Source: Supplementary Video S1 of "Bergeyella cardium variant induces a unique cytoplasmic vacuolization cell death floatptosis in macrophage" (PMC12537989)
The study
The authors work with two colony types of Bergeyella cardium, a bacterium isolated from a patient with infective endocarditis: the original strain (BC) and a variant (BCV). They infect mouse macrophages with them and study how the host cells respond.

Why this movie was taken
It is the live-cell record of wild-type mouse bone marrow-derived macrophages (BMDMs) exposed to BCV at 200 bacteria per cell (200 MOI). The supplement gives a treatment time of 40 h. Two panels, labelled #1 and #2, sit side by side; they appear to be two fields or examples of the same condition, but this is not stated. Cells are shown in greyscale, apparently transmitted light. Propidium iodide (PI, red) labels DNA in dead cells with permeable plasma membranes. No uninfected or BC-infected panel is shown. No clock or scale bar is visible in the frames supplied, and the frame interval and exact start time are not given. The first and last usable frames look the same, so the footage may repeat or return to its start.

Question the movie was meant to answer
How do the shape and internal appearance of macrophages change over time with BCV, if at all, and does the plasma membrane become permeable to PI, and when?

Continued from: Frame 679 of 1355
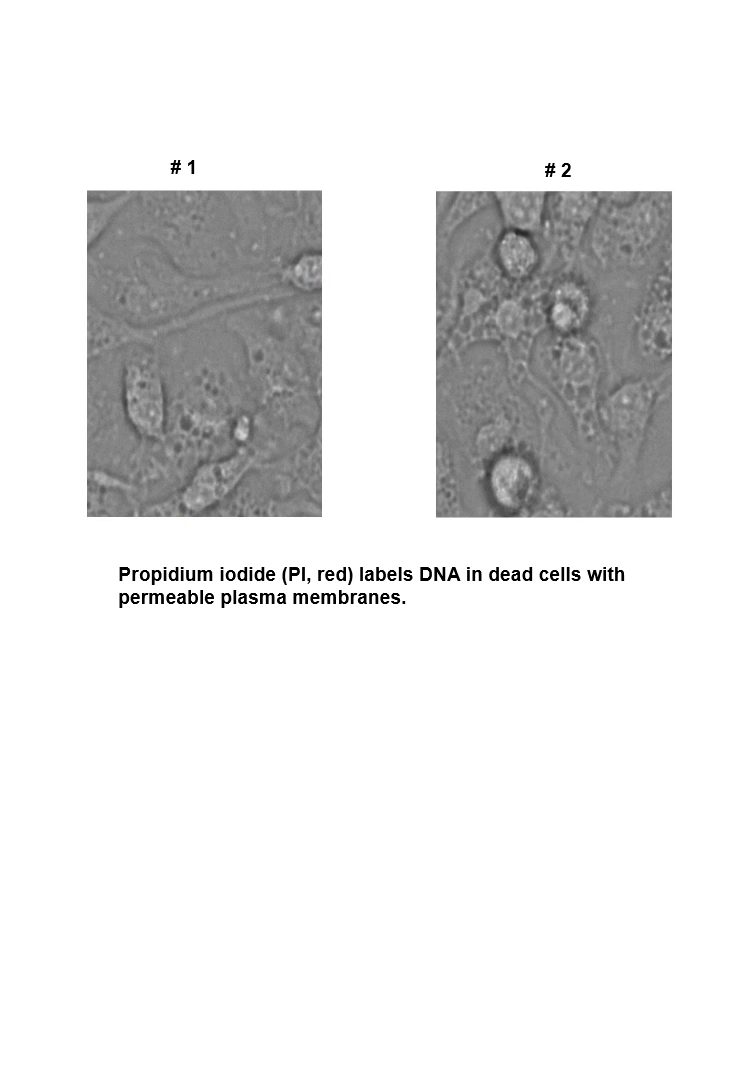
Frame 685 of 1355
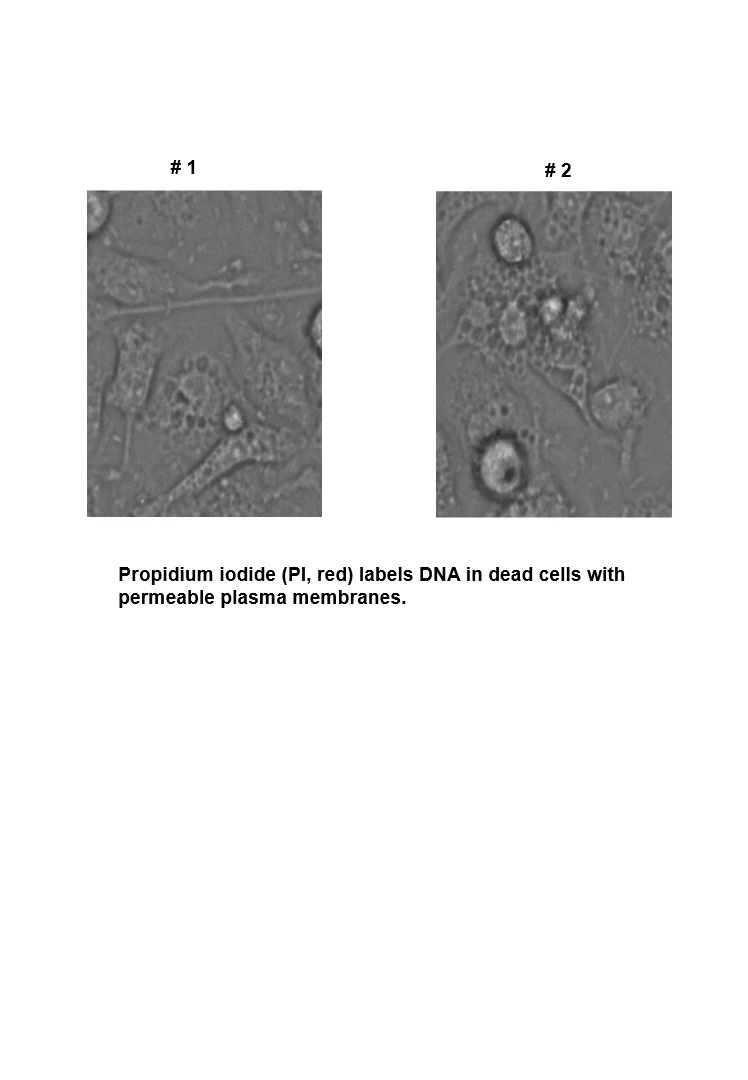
The macrophages in #2 now remodel for the first time, and none takes up PI. The large central cell gathers its vacuoles into a dense honeycomb around pale, vacuole-free areas, probably one or more nuclei. This fits inward transport of endosomes or macropinosomes as the cell reshapes, though a focus change could sharpen the same pattern. Its elongated neighbour draws most of its vacuolated body up against it, leaving a narrow tail that still holds several vacuoles; actomyosin contraction with a lasting adhesion at the tip would do this. The granular refractile body between them shrinks to a smaller bright remnant, by partial uptake, breakup or drift.

The two large rounded cells stay round and PI-negative, so rounding alone is not rupture. The lower one shows a distinct dark, round inclusion, possibly a vacuole. #1 repeats its opening changes, which supports a replay and adds no new evidence. The jump again prevents a rate estimate.

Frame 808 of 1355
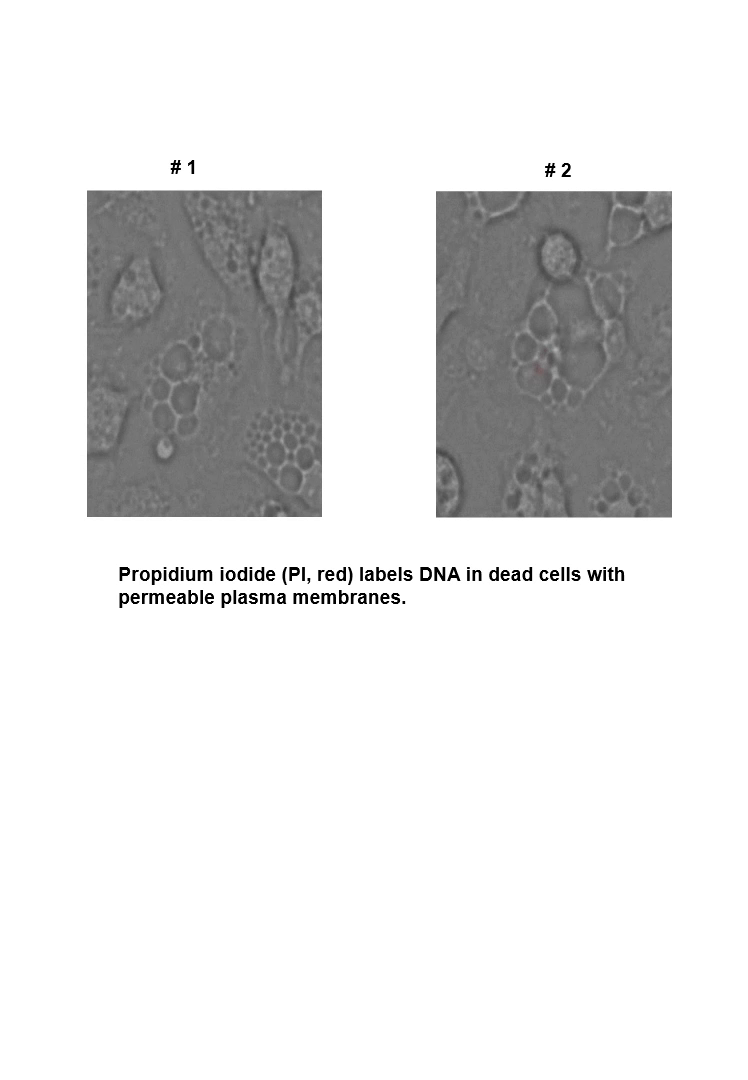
The central vacuolated mass in #2 turns its honeycomb into a few giant compartments, so the coarsening seen in #1 is not peculiar to one cell. Its vacuoles enlarge steadily as their number falls, and the late jump to a dominant right-hand compartment suggests fusion of large neighbours on top of fluid influx, though no single merger is resolved. Cytoplasm is left as thin septa and a hazy central patch. The elongated neighbour merges into or overlaps this mass, so it may contain more than one cell. Vacuoles also enlarge in macrophages at the edges of #2.

A faint PI speck now appears among the smaller left-hand vacuoles. It could be early dye entry into a squeezed nucleus, or engulfed stained debris; after the unstable weak PI in #1, it does not yet establish death. The rounded cell above briefly tapers, then rounds again without PI, so it still seems able to reshape. #1 repeats its earlier sequence.

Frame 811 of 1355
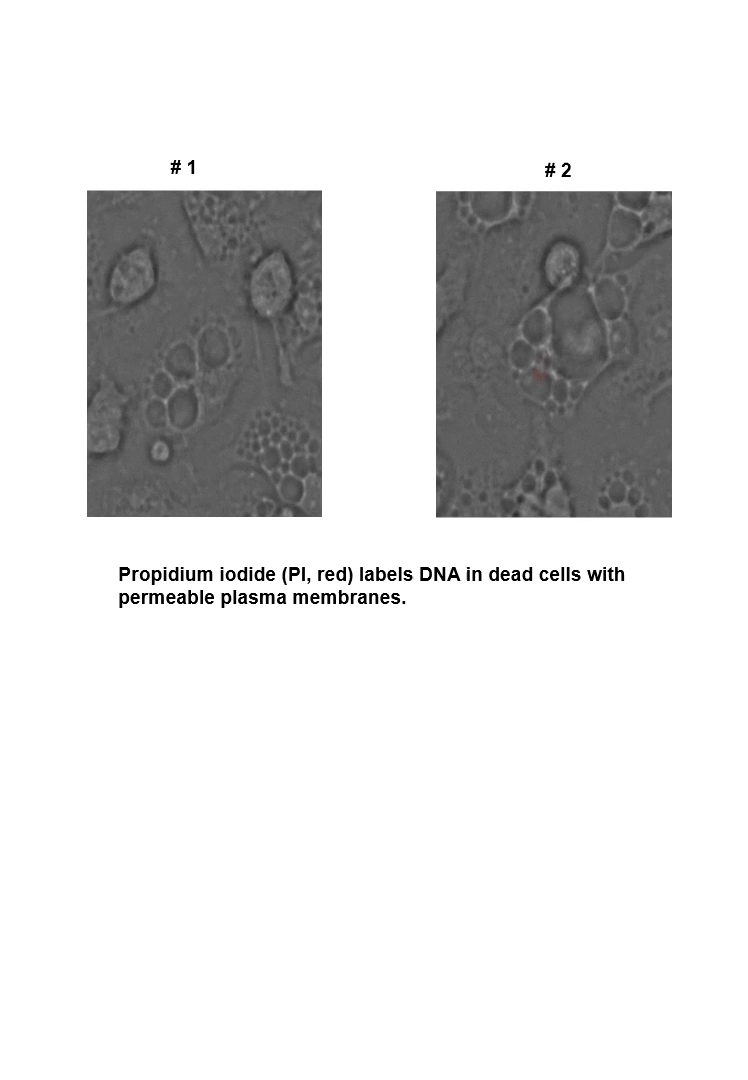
The central mass in #2 probably consolidates further. The large spaces above and below its hazy patch now read as one ovoid compartment with a smoother margin, as expected if they fused. The patch persists within its outline, so it may be cytoplasm or a nucleus lying over or under the vacuole, and a focus change could also hide a septum. The smaller vacuoles around it mostly persist, and the outer edge pulls into straight spans, suggesting cortex stretched between attachment points.

The PI patch stays among the same left-hand vacuoles and becomes slightly clearer. That favours real stained material over a passing flicker, but it does not fill a nucleus, so trapped debris and early dye entry both remain possible.

The rounded cell above sends a tapered process along the giant vacuole and excludes PI, again showing a working cytoskeleton. The rounded cell at the lower left edge is replaced by flat, vacuolated cytoplasm; it may have spread or left the field. #1 repeats its earlier contraction.

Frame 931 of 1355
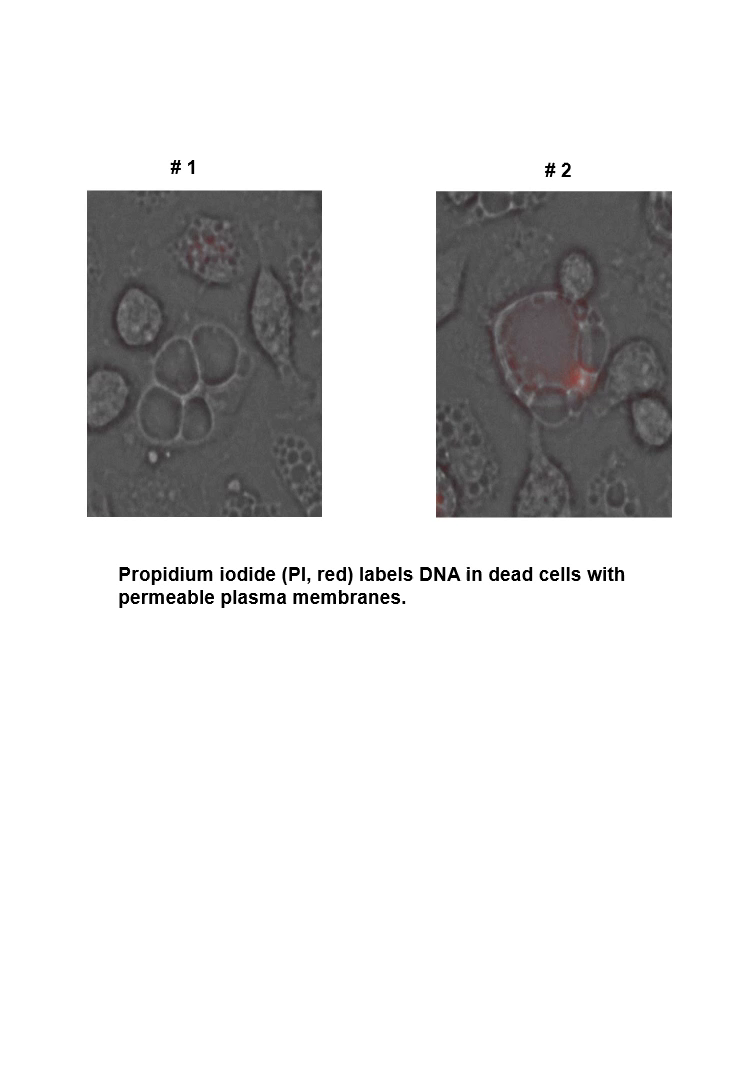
The giant-vacuole cell in #2 now probably loses its plasma membrane barrier. PI first appears at its lower-right edge near frame 880, persists there and grows into a dense patch wedged between vacuoles, probably the displaced nucleus. It then jumps at the end, with fainter PI across the giant compartment and along its rim that may mark RNA in cytoplasm stretched over it, or out-of-focus glow. PI rises in other cells at that same moment, and the transmitted image is at its darkest, which lets weak PI show; the final jump is therefore exaggerated, but the earlier growth of the patch is not explained that way.

Beforehand, the compartment's hazy patch clears and small vacuoles line its margin. It then widens as the upper-left vacuole and much of that border disappear, suggesting late fusion, while the angular outline rounds as fluid pressure rises or attachments release. Here swelling may contribute to rupture. The earlier left-hand speck fades early in this interval, well before the lasting signal starts elsewhere in the cell, so it did not mark this breach.

PI-negative neighbours still move: one extends a process to the swollen cell and draws closer, while two rounded cells arrive at its right. Engulfment is not seen. #1 replays.

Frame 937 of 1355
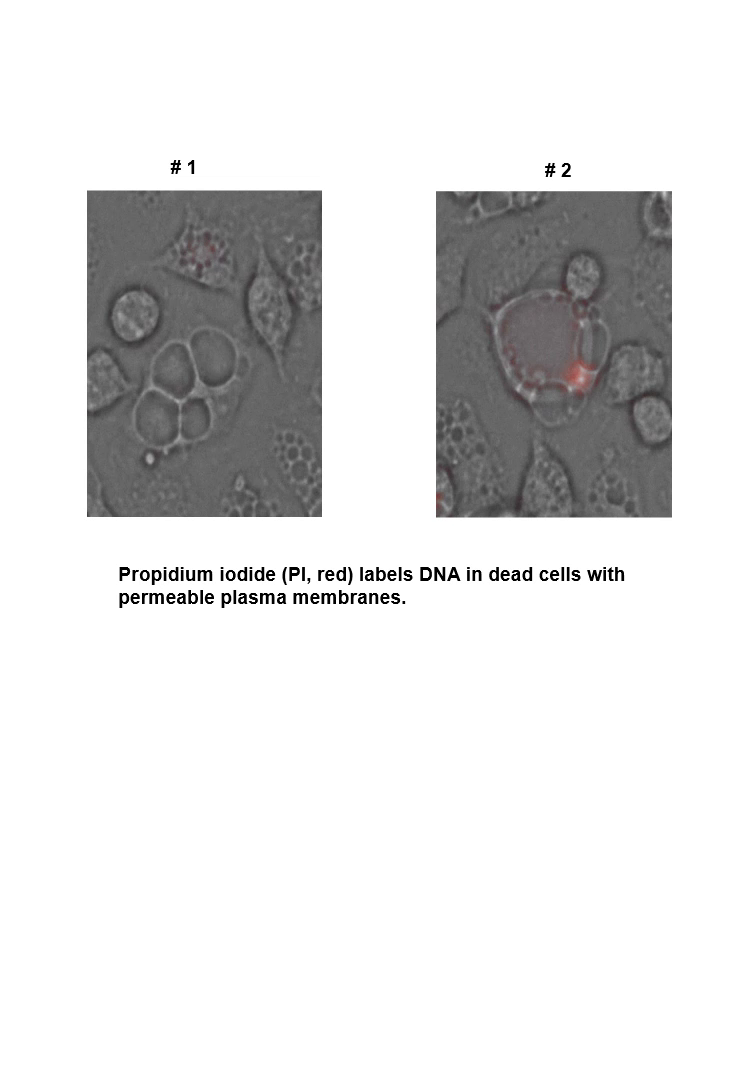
The giant-vacuole cell in #2 keeps its PI signal, which strengthens the case that its plasma membrane has been breached. The dense patch stays wedged between the same vacuoles and becomes slightly more solid, as expected of dye held on DNA in a displaced nucleus, whereas the weak PI in #1 came and went. Faint PI persists over the giant compartment and in spots along its rim, probably on RNA in the thin remaining cytoplasm.

The giant vacuole and the smaller ones beside and below it stay inflated. Plasma membrane leakage has therefore not immediately collapsed them, probably because their own membranes still hold. The margin keeps taut points at the upper left, so some attachments remain.

The PI-negative neighbours are still motile: the one below shortens the process it had extended toward the dying cell, and the one at the right becomes more angular. Neither engulfs it. #1 continues its replay.

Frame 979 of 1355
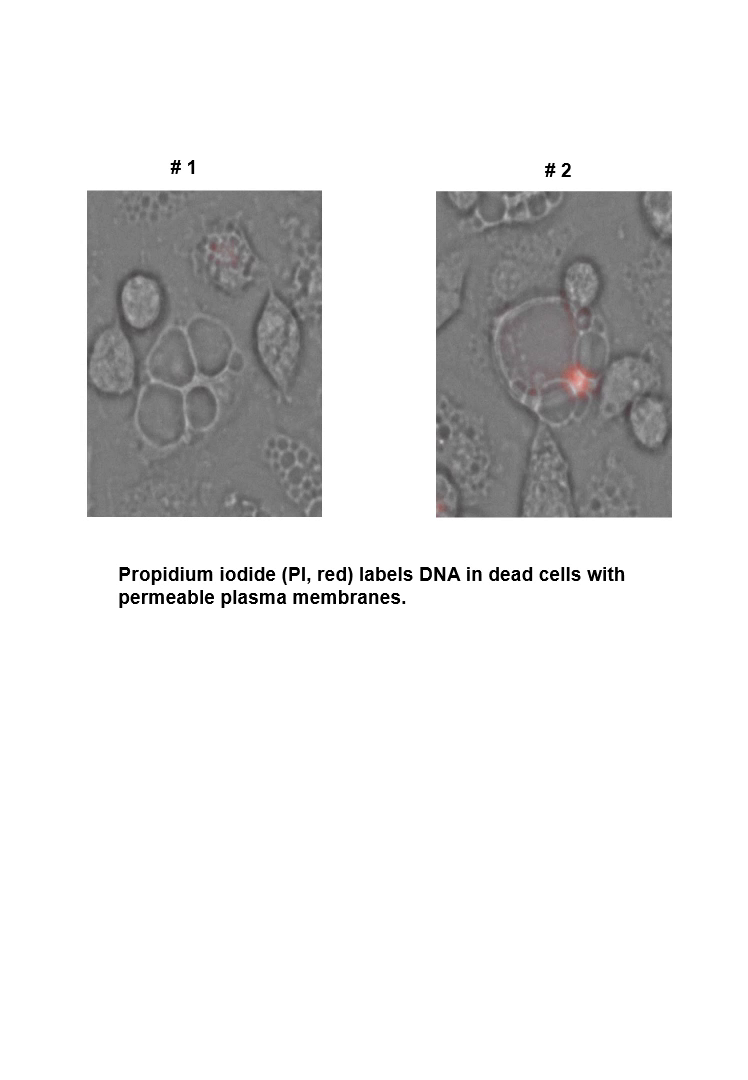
The breached giant-vacuole cell in #2 keeps PI throughout while three PI-negative macrophages engage it. Its dense patch holds the same place between vacuoles and ends brighter, as expected of dye retained on DNA in a trapped nucleus; its apparent size shrinks and grows with the displayed PI, so condensation cannot be read from it. The weaker PI over the giant compartment fades and partly returns in the same way. The outline softens for a time but still ends with a small corner at the upper left, so some attachment or cortical tension probably remains. The giant vacuole stays inflated, its own membrane probably still intact.

The cell below re-extends its process until the tip meets the dying cell's margin, the one above tapers toward it, and the right-hand one presses close to the PI-rich patch. This could be efferocytic probing, guided by "find-me" and "eat-me" signals, but no engulfment is seen. #1 continues its replay.

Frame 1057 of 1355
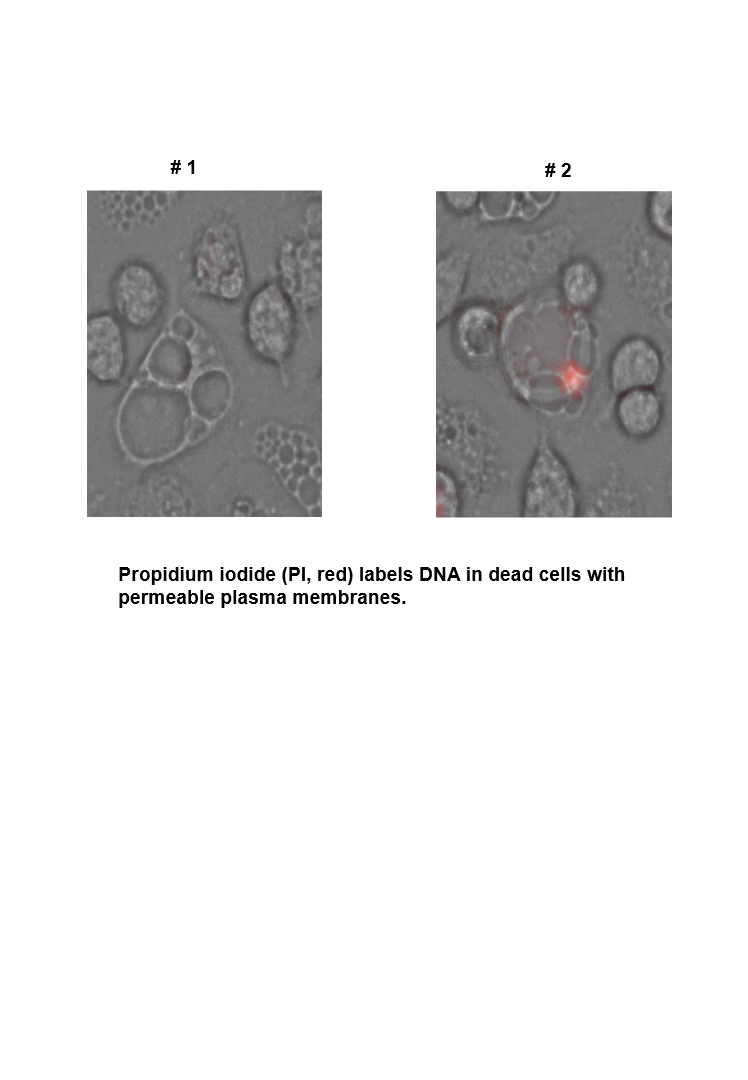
The breached giant-vacuole cell in #2 is now slowly deflating. Its dense PI patch holds its place, so the barrier stays lost, but the outline draws inward, mostly late in this interval, and the giant compartment and the side vacuoles shrink with it while remaining recognisable. The vacuole membranes are probably beginning to leak, or water is leaving as ion gradients collapse; gradual loss argues against a sudden burst. A second cell, at the lower-left edge, also keeps PI, so death here is not confined to the giant-vacuole cell.

The neighbours do not clear the corpse. The right-hand macrophage backs off and rounds against its companion, and the lower one pulls its body away, leaving a thin strand toward the corpse. This weakens my efferocytic probing reading; ordinary motility fits as well. A rounded, PI-negative cell with granular contents arrives on the left and comes to lie against the margin, without visible engulfment. #1 replays its septum loss.

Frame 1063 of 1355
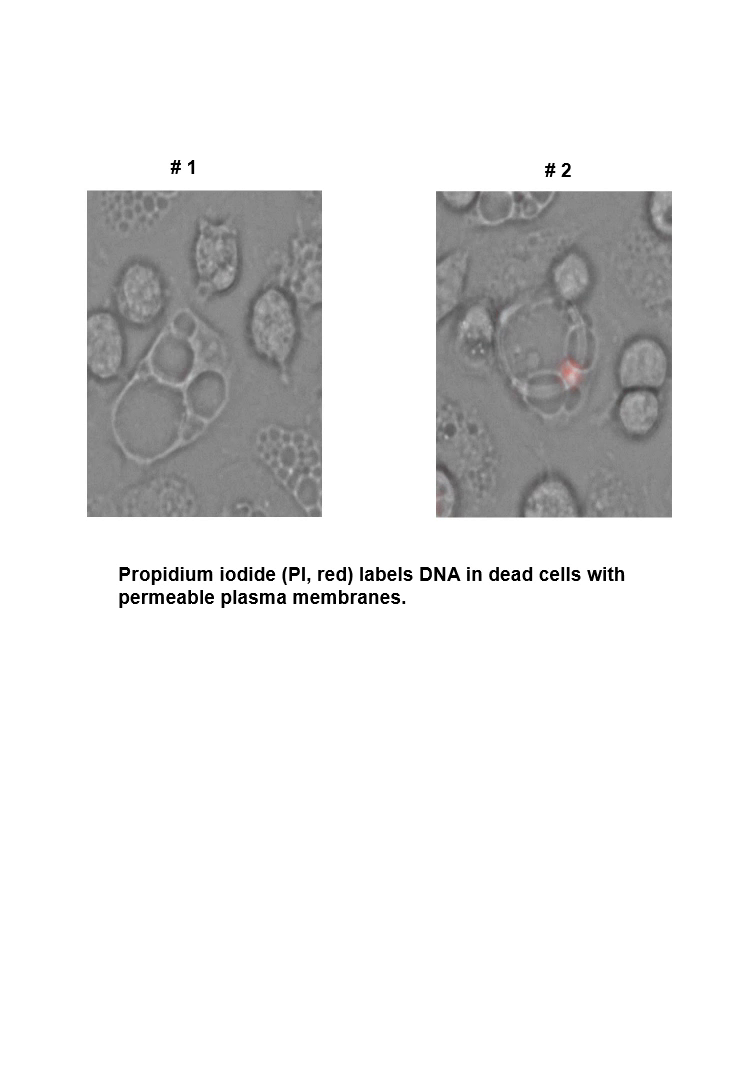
The breached cell in #2 does not measurably deflate further over this short step: its giant compartment and side vacuoles keep their size and arrangement, so the shrinkage I described is slow or intermittent, and the vacuole membranes probably still hold. PI stays in the same wedge between vacuoles, as expected of dye on DNA in a trapped nucleus. The weaker PI over the giant compartment and along the rim almost disappears, but it dims together with the lower-left cell, so a drop in displayed signal is more likely than loss of nucleic acid.

The living neighbours keep remodelling without clearing the corpse. The macrophage below loses the strand it pointed toward the corpse and rounds up, further weakening the efferocytic reading. The left-hand cell narrows beside the margin and gathers dark and bright granules at its lower end, while the upper cell becomes slightly angular; neither shows clear PI or visible engulfment. #1 replays.

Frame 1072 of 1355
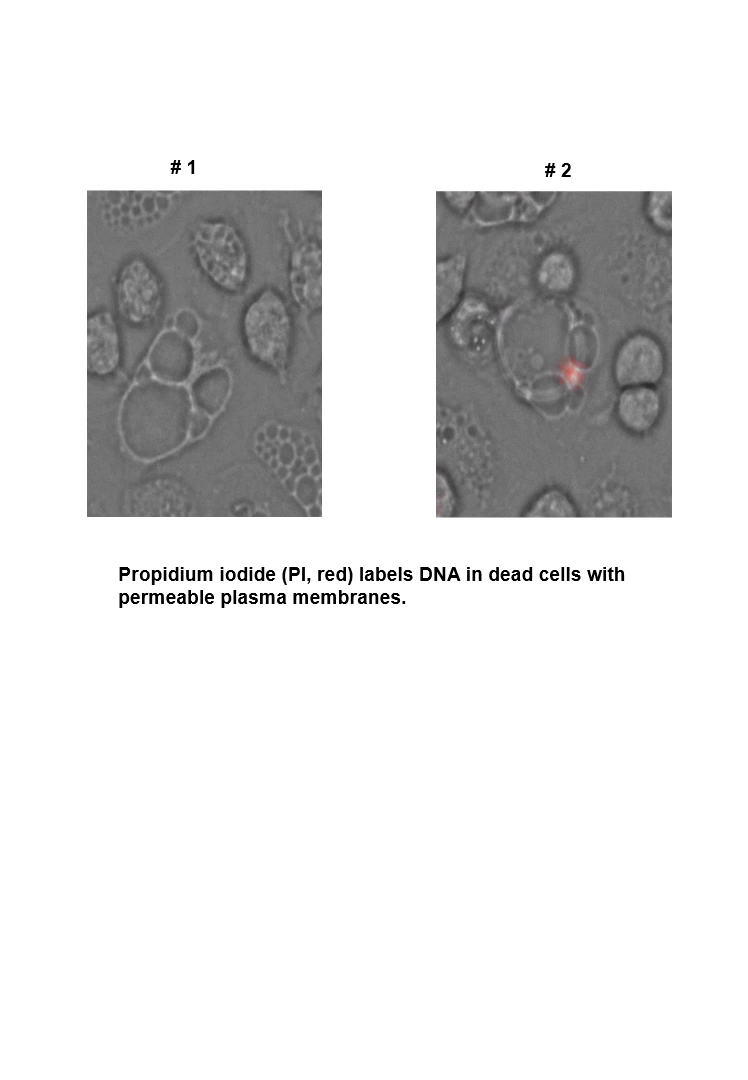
The macrophage on the left of the breached cell in #2 is reorganising its own interior rather than clearing the corpse. It broadens from a narrow shape into a rounded one, and the granules at its lower end come to lie in a rounded, dark-rimmed pocket with a few bright specks. This could be a phagosome or macropinosome holding swallowed debris or bacteria, but a fold in the cell or a focus change could look similar. It excludes visible PI and presses against the corpse's margin without a clear cup around it, so the contents cannot be traced to the dying cell.

The breached cell keeps its giant compartment and side vacuoles at nearly the same size. Its wedged PI patch persists, so the slow deflation remains paused and the vacuole membranes probably still hold. The upper neighbour rounds into a smaller profile, and the lower one withdraws largely out of view, another sign that living cells are not gathering for engulfment. #1 replays.

